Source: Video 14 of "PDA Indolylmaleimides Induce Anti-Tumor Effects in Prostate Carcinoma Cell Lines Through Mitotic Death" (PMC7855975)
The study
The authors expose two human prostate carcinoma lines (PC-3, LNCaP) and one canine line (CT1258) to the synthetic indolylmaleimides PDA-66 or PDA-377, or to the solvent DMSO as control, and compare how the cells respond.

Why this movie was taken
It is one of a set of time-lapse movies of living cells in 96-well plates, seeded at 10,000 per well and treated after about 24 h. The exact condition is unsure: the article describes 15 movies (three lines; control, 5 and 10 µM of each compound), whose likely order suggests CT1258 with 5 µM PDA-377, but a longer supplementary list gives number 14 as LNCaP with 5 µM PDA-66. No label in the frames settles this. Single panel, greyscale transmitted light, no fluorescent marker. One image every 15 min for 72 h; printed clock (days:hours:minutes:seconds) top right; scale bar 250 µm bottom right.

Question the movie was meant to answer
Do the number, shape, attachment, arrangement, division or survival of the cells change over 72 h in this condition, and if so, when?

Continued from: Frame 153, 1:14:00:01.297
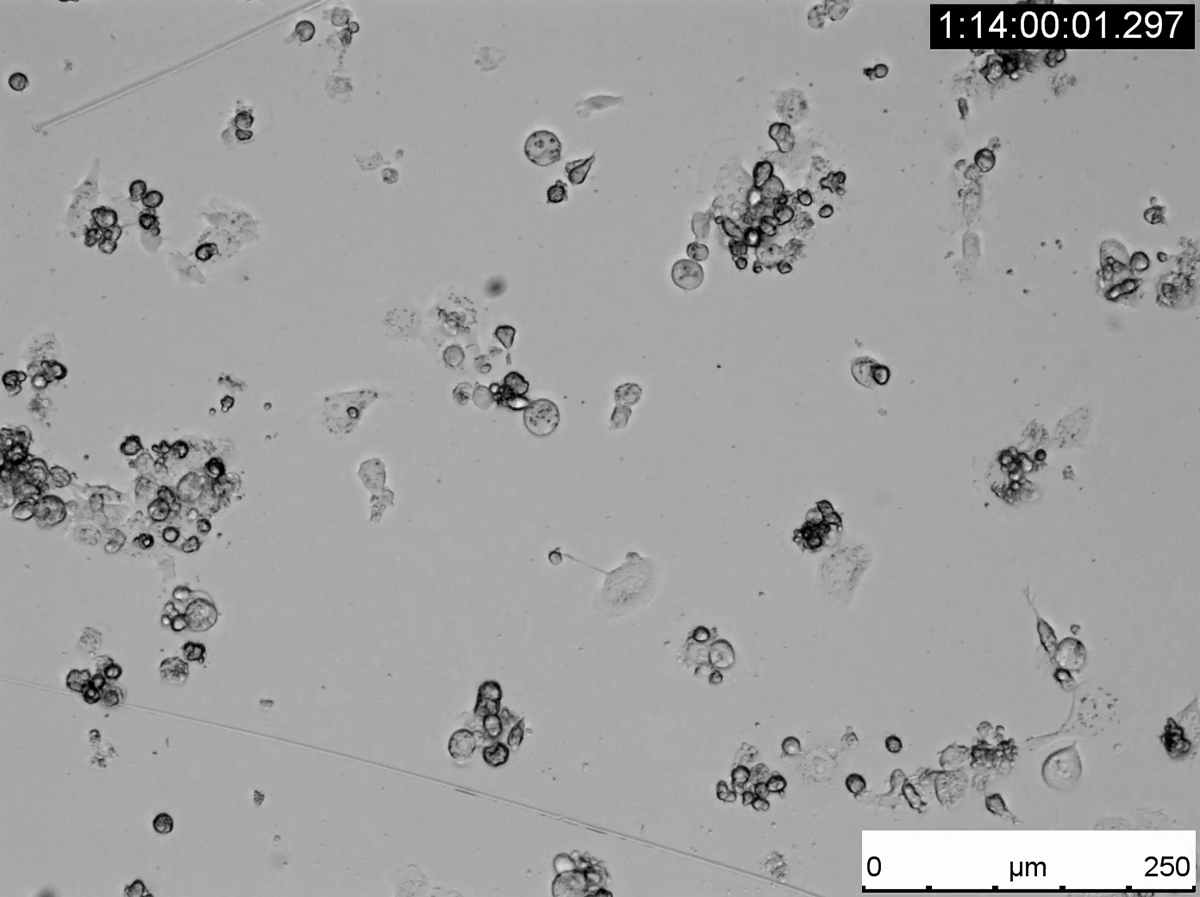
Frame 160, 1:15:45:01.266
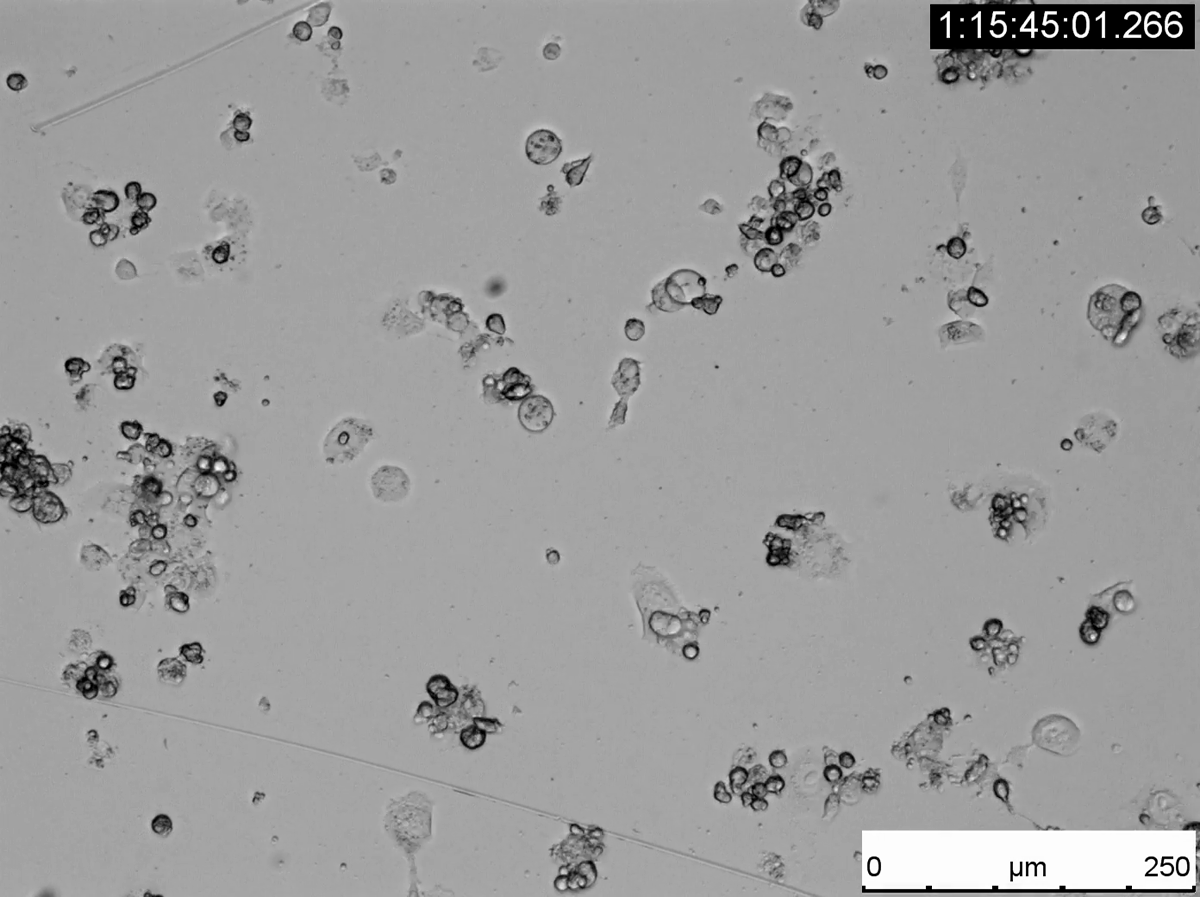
Rounded cells are leaving their hold undivided, and this interval settles one ambiguous case. The cell left of centre that had become two-lobed draws its lobes together and is a single flat, granular disc by 39 hours. Two daughters or a shrunken corpse were not the result, so escape without visible division, probably mitotic slippage or failed cytokinesis, now fits best.

On the right, a spindle-shaped cell contracts within 15 minutes against a large sphere, leaving a fine retraction fibre behind; it ends as a small, dark body, so collapse fits better than mitotic rounding. The sphere stays smooth until 39 hours, then bursts into lobes by 39.25 and remains a cluster of vesicles at 39.75. Apoptosis would look like this, but other cells here have blebbed just as violently and then respread, so its fate is open.

Spread cells stay strongly motile. The former teardrop cell leaves its small dark body behind, the tether gone, and joins a nearby rounded group. Another carries two dark bodies about 90 µm in 45 minutes, probably through persisting adhesion. The two large central spheres remain undivided, and I see no population growth.

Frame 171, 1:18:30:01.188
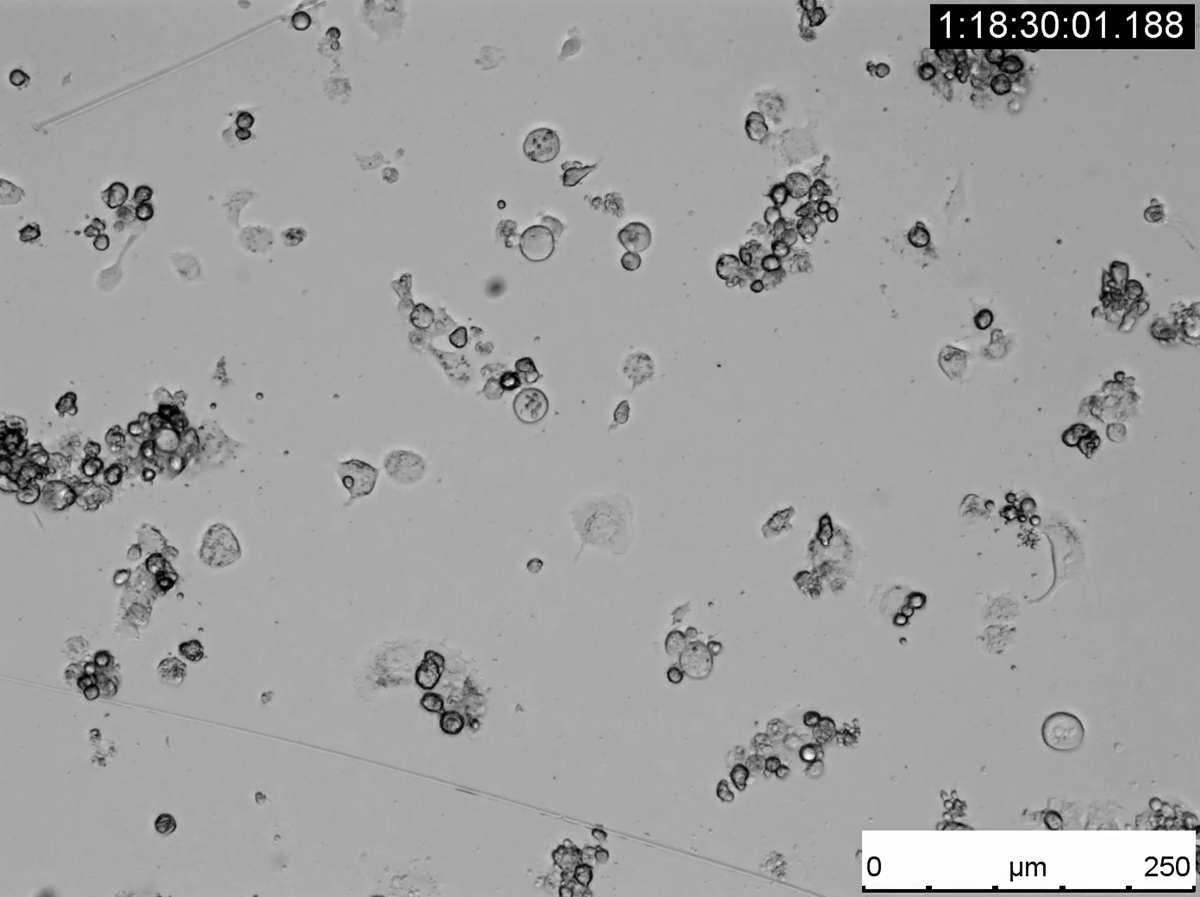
One sphere that burst into blebs is recovering, and it gives the nearest thing to a division so far. The vesicle cluster on the right draws in its blebs and by 40.5 hours is a smooth lobe against a granular one. By 41.75 both are flattening, abutting along a sharp line, as its dark companions are drawn off; by 42.5 they are two granular halves with a paler gap. Late, untidy cytokinesis into two daughters fits, but so does one deeply furrowed cell, since nuclei are unresolved.

Rounding recruits a new large cell: the broad, flat one at lower right loses its tether to its neighbours by 40.5 hours and is a sharp-edged sphere by 41, undivided at 42.5. Mitotic entry fits; detachment is possible.

Motility is polarised in several survivors. One crawls out from beneath a cluster of dark bodies by 41.5 hours, then becomes a crescent with a broad, convex front and a pointed rear, suggesting actin protrusion with slow rear release. Another leaves a sphere near centre, its strand gone by 41.5 hours. On the left, the upper part of one group compacts into the edge clump. The flat disc left of centre persists, both long-held central spheres remain undivided, and I see no population growth.

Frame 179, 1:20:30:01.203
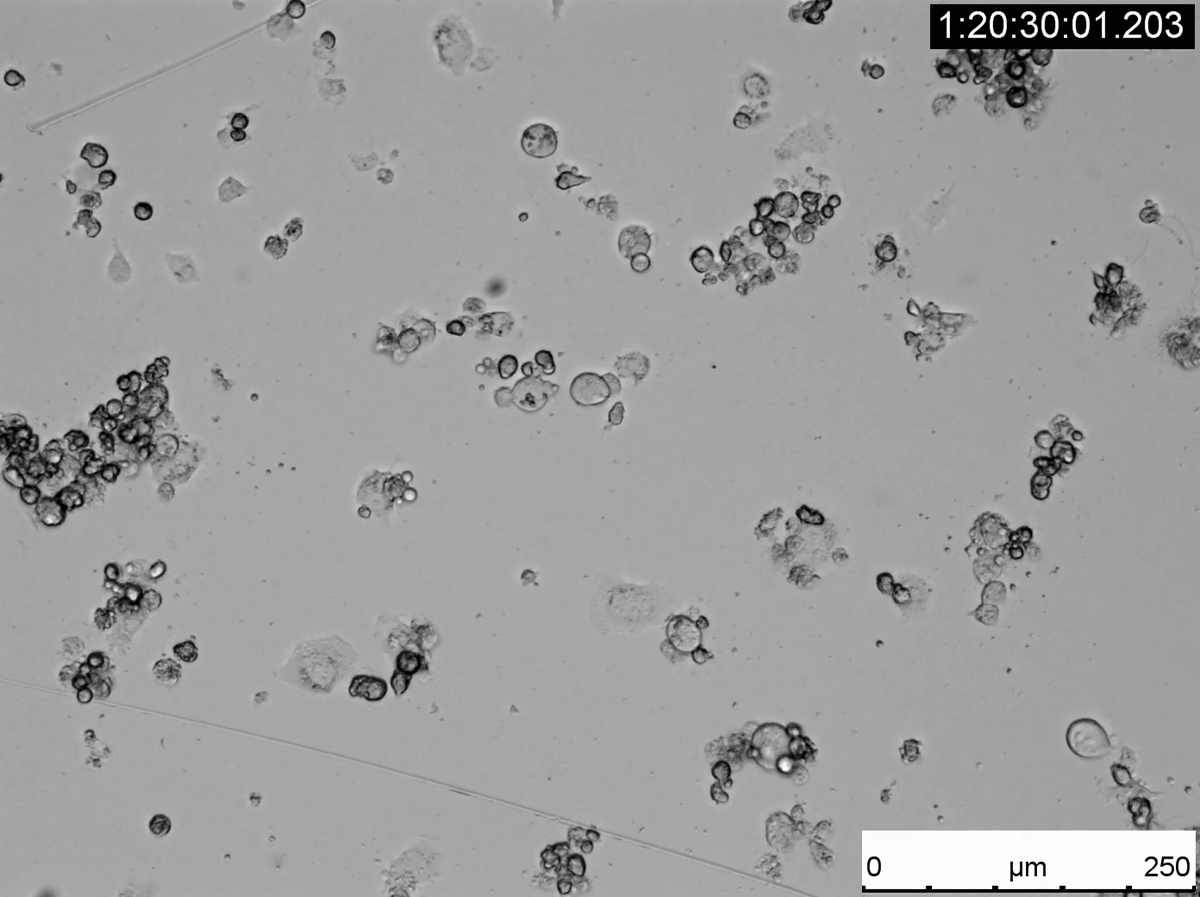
Escape from rounding is proving no guarantee of survival. The flat disc left of centre, which respread undivided, is intact and touching its neighbour at 43.75 but vesicular at 44 and a shrunken cluster of vesicles by 44.25. Delayed apoptosis after mitotic slippage fits best, though recovery after blebbing remains possible.

The two granular halves on the right, left by the sphere that blebbed, stay together and contract within 15 minutes, by 44.5 hours, into two abutting, similar rounded bodies roughly 20 µm across. That strengthens the case for two daughters, or a two-lobed cell that never finished dividing.

The long-held central spheres are brought together by 43.5 hours, one shifting about 90 µm, probably carried by a small cell beneath it. By 44.5 hours the lower one is irregular and lobed, while the other stays round with a flat body at its side; neither has clearly divided. A new large sphere appears in the lower clump by 44.25 hours, so rounding continues.

Traction persists: one granular cell joins the left clump, another crawls from beneath dark bodies and stays spread, and the lower-right sphere is drawn into a teardrop toward its neighbours. I see no population growth.

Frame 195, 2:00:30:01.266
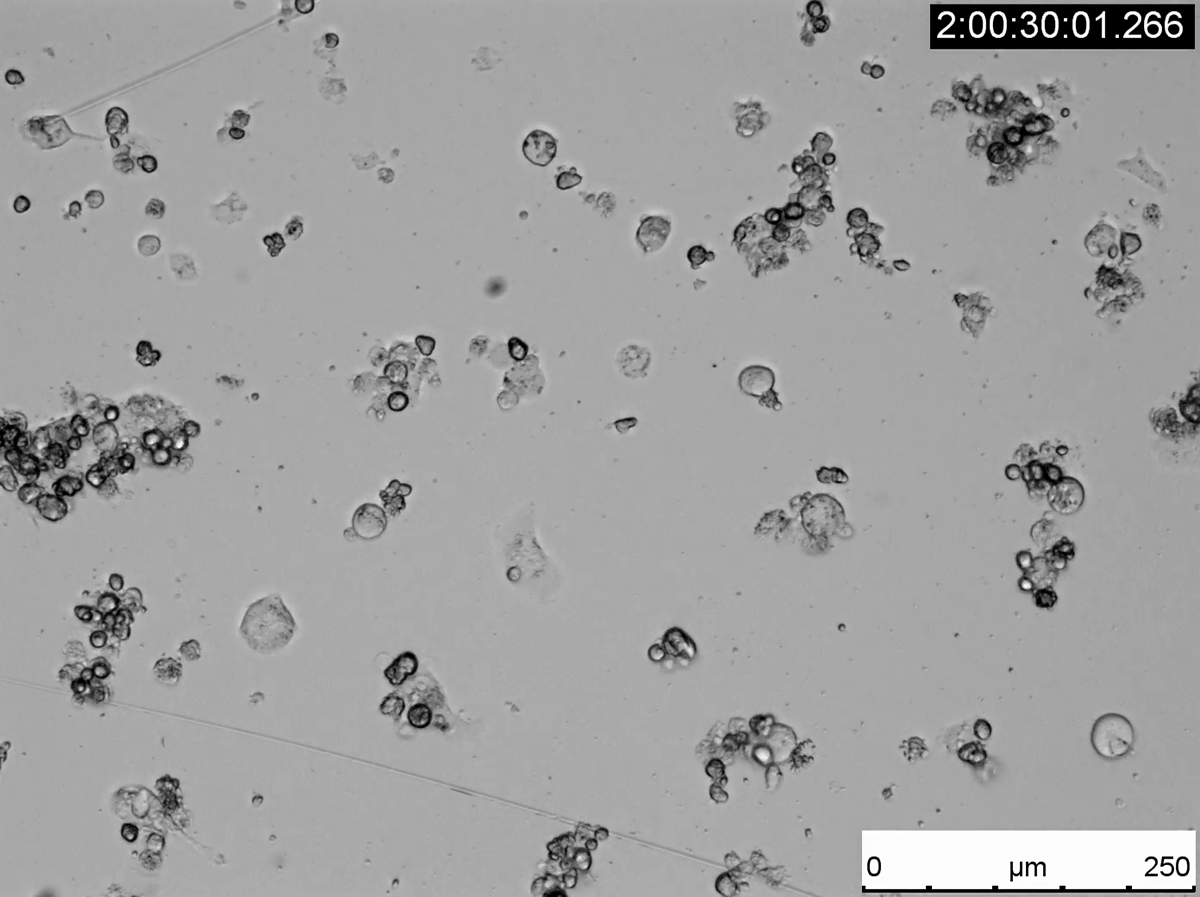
Rounding is now recruiting unusually large cells, as expected if cells that left mitosis undivided kept growing and tried again. A flat, granular cell among dark bodies at lower right-centre is still spread at 47.25 hours and a sphere about 35 µm across by 47.75, more than twice as wide as many small dark spheres nearby. Another spread cell left of centre rounds by 46.5 hours. Polyploid re-entry into mitosis is my guess; swelling or fusion could also enlarge them, and no nuclei are resolved.

The lower-right teardrop does more than stretch: it briefly respreads, with a thin margin at 45.25–45.5 hours, then frees itself and is a smooth sphere by 46, so partial exit from rounding can reverse. The paired bodies on the right fare worse: one blebs at 45.75 and both are knobbly by 46.5, so a division there, if it was one, left no healthy daughters.

One long-held central sphere travels roughly 125 µm, still undivided and probably carried by a spread cell; its lobed partner is no longer distinct from a flat, granular group.

Crawling persists: a flat cell leaves the large upper clump by 47.75 hours, while another at lower left elongates, then contracts into a compact disc by 48.5, perhaps starting to round.

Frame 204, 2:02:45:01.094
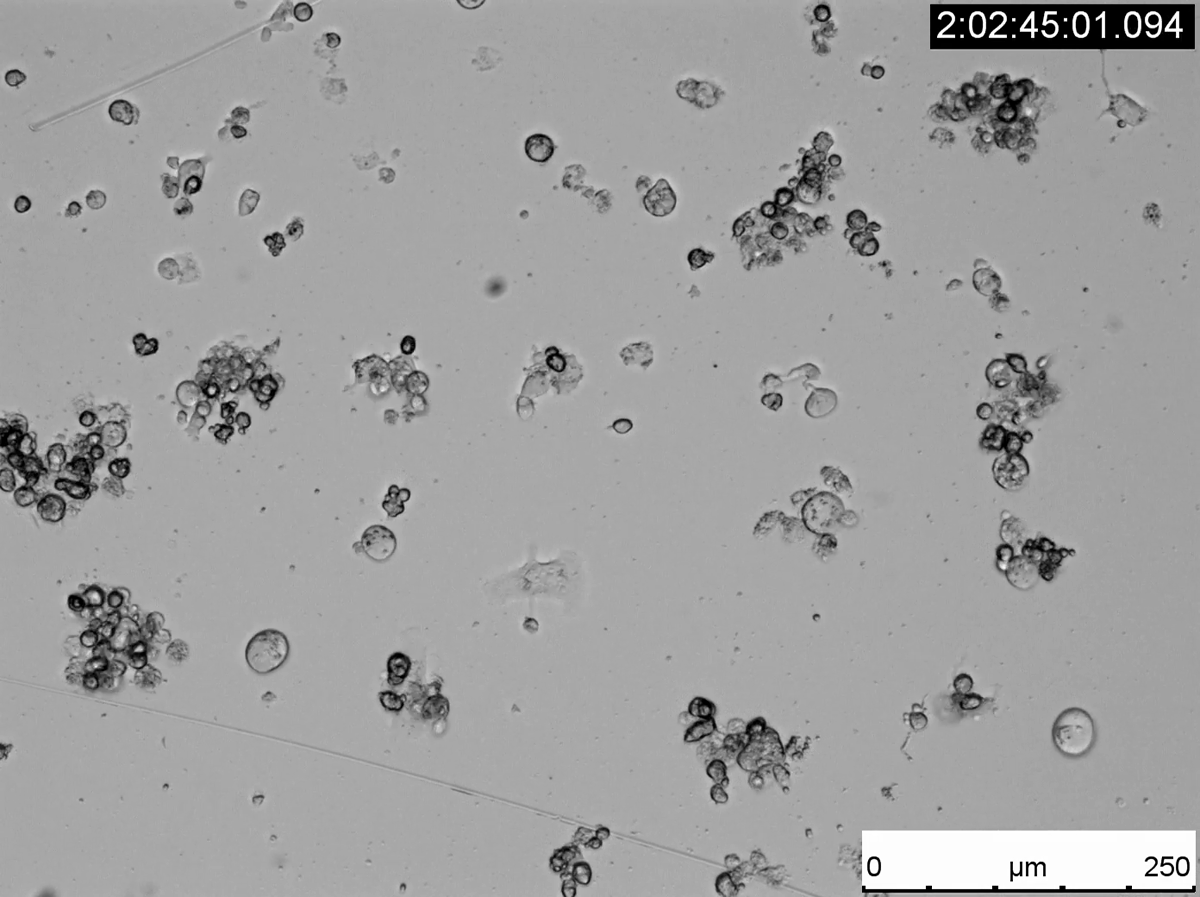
The shrinking disc at lower left has proved to be a rounding cell: a smooth sphere by 48.75 hours, roughly 35 µm across and undivided through 50.75. Two hours is already longer than ordinary mitotic rounding usually takes and fits a cell held in mitosis. Its size also fits my guess that enlarged, possibly polyploid cells re-enter, though no nuclei are resolved. The lower-right giant likewise stays round and undivided.

Traction from the remaining adherent cells is remodelling the groups quickly. The inner part of the left-edge clump pulls free between 50 and 50.5 hours, while a group from lower left travels roughly 120 µm and fuses with the lower-left cluster by 50.75. On the right, another cluster carries dark bodies into the central right-hand chain by 50.5, as the lower end separates. Spread cells probably haul adherent spheres and corpses, so this is regrouping, not growth.

One central sphere shifts about 50 µm in 15 minutes, now linked by a thin strand to an elongated body. A carrier cell is likelier than cytokinesis, but unequal division is not excluded.

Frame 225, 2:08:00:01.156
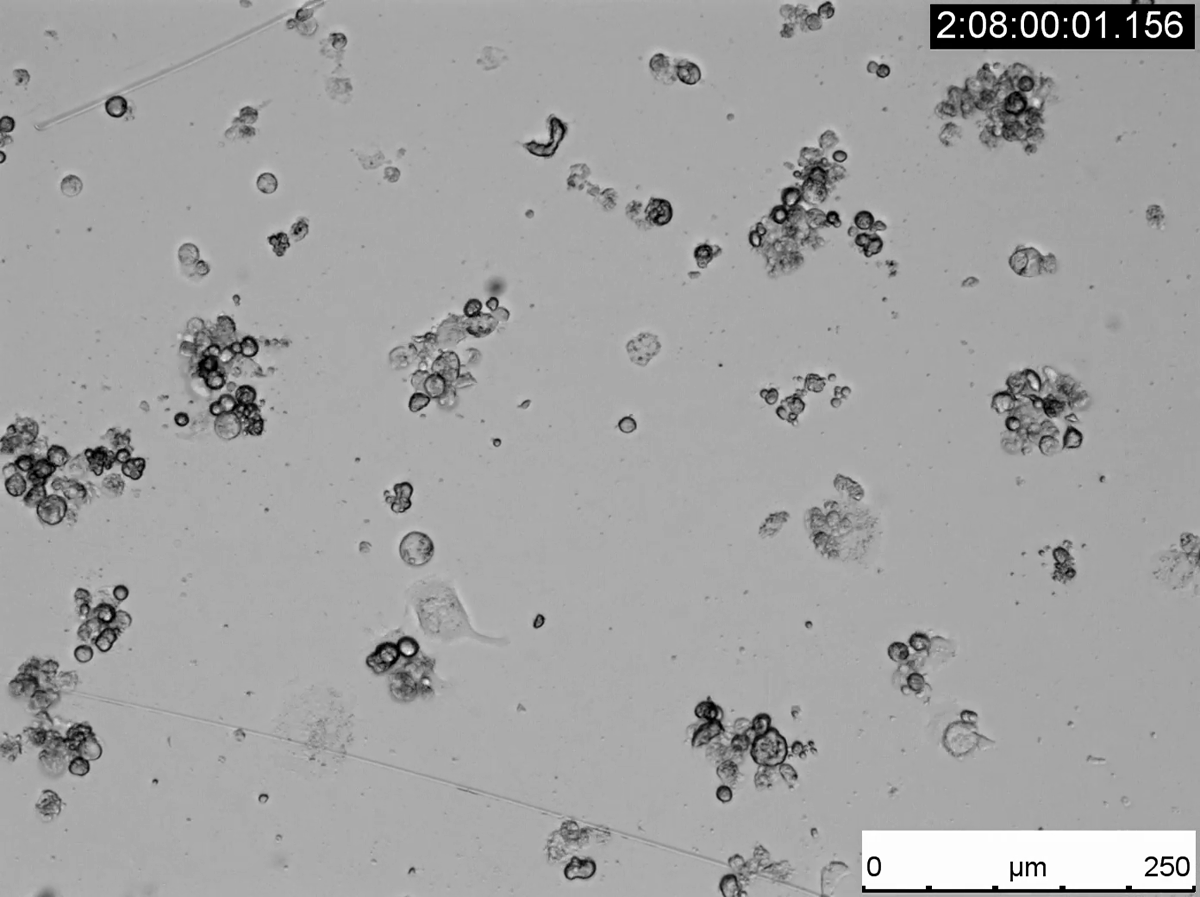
The giant lower-left cell now gives the clearest evidence so far for failed cytokinesis. Round since about 48.75 hours, it pinches into two unequal lobes by 52.5, blebs at 52.75, is one sphere again by 53.25, and is a single broad, thin, granular sheet by 54.25. Probably it left mitosis, built an actomyosin furrow and lost it before the daughters separated, as can happen when microtubules do not stabilise the furrow. That would leave one polyploid cell; cortical contraction without mitosis could look similar, and nuclei are unresolved.

The lower-right giant blebs violently at 53 hours, throwing out long, ragged arms, stays lobed until about 54.5, is a sphere by 55 and a teardrop at 56, so its blebbing too was reversible. The large right-central sphere starts to flatten by 52.25 and is a sheet by 53.

Death continues in parallel: the sphere previously linked by a strand breaks into lobes at 52.25 hours, is a knobbly mass by 53 and scattered small bodies by 54.25, making a completed division unlikely. Flat cells still crawl with long tails, and the right-hand chain partly compacts while another group is carried outward. I see no population growth.

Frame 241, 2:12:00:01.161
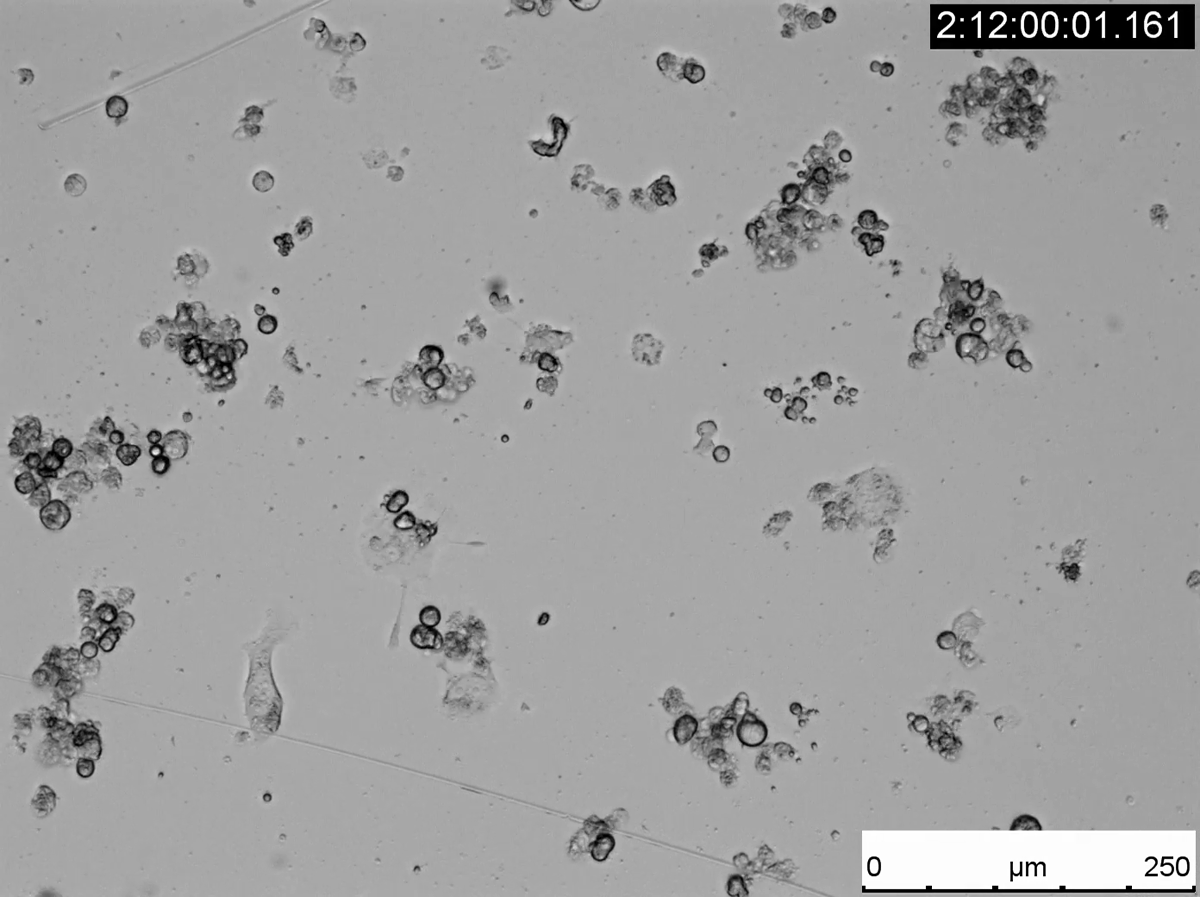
The enlarged cell from the apparent failed cytokinesis is not only alive but polarised and crawling, so leaving rounding without daughters has not cost it its working actin and adhesions. It narrows, moves against the lower-central cluster by 58 hours, then backs away and by 60 hours is a spindle with a pale, trailing or leading extension. Contact inhibition of locomotion could explain the reversal. Whether it is polyploid remains unresolved.

Another rounded cell nearby ends in death, perhaps through a failed division. A smooth sphere meets a spread cell by 56.75 hours and sits on it, still undivided, at 57.25. At 57.5 it breaks into about three smooth lobes and at 57.75 is two small, abutting spheres; by 58 one is vesicular, and by 58.75 both are dark, shrunken bodies. Apoptotic fragmentation after a prolonged hold fits best, with an unequal, abortive cytokinesis not excluded.

Adherent cells still haul the rest: the right-hand cluster travels as a unit, over 100 µm in the last two hours, and a cell leaving the lower right-central group probably carries off an isolated sphere after 59.25. Smooth spheres in the upper-right clump give way to dark, granular bodies. I see no clean division or population growth.

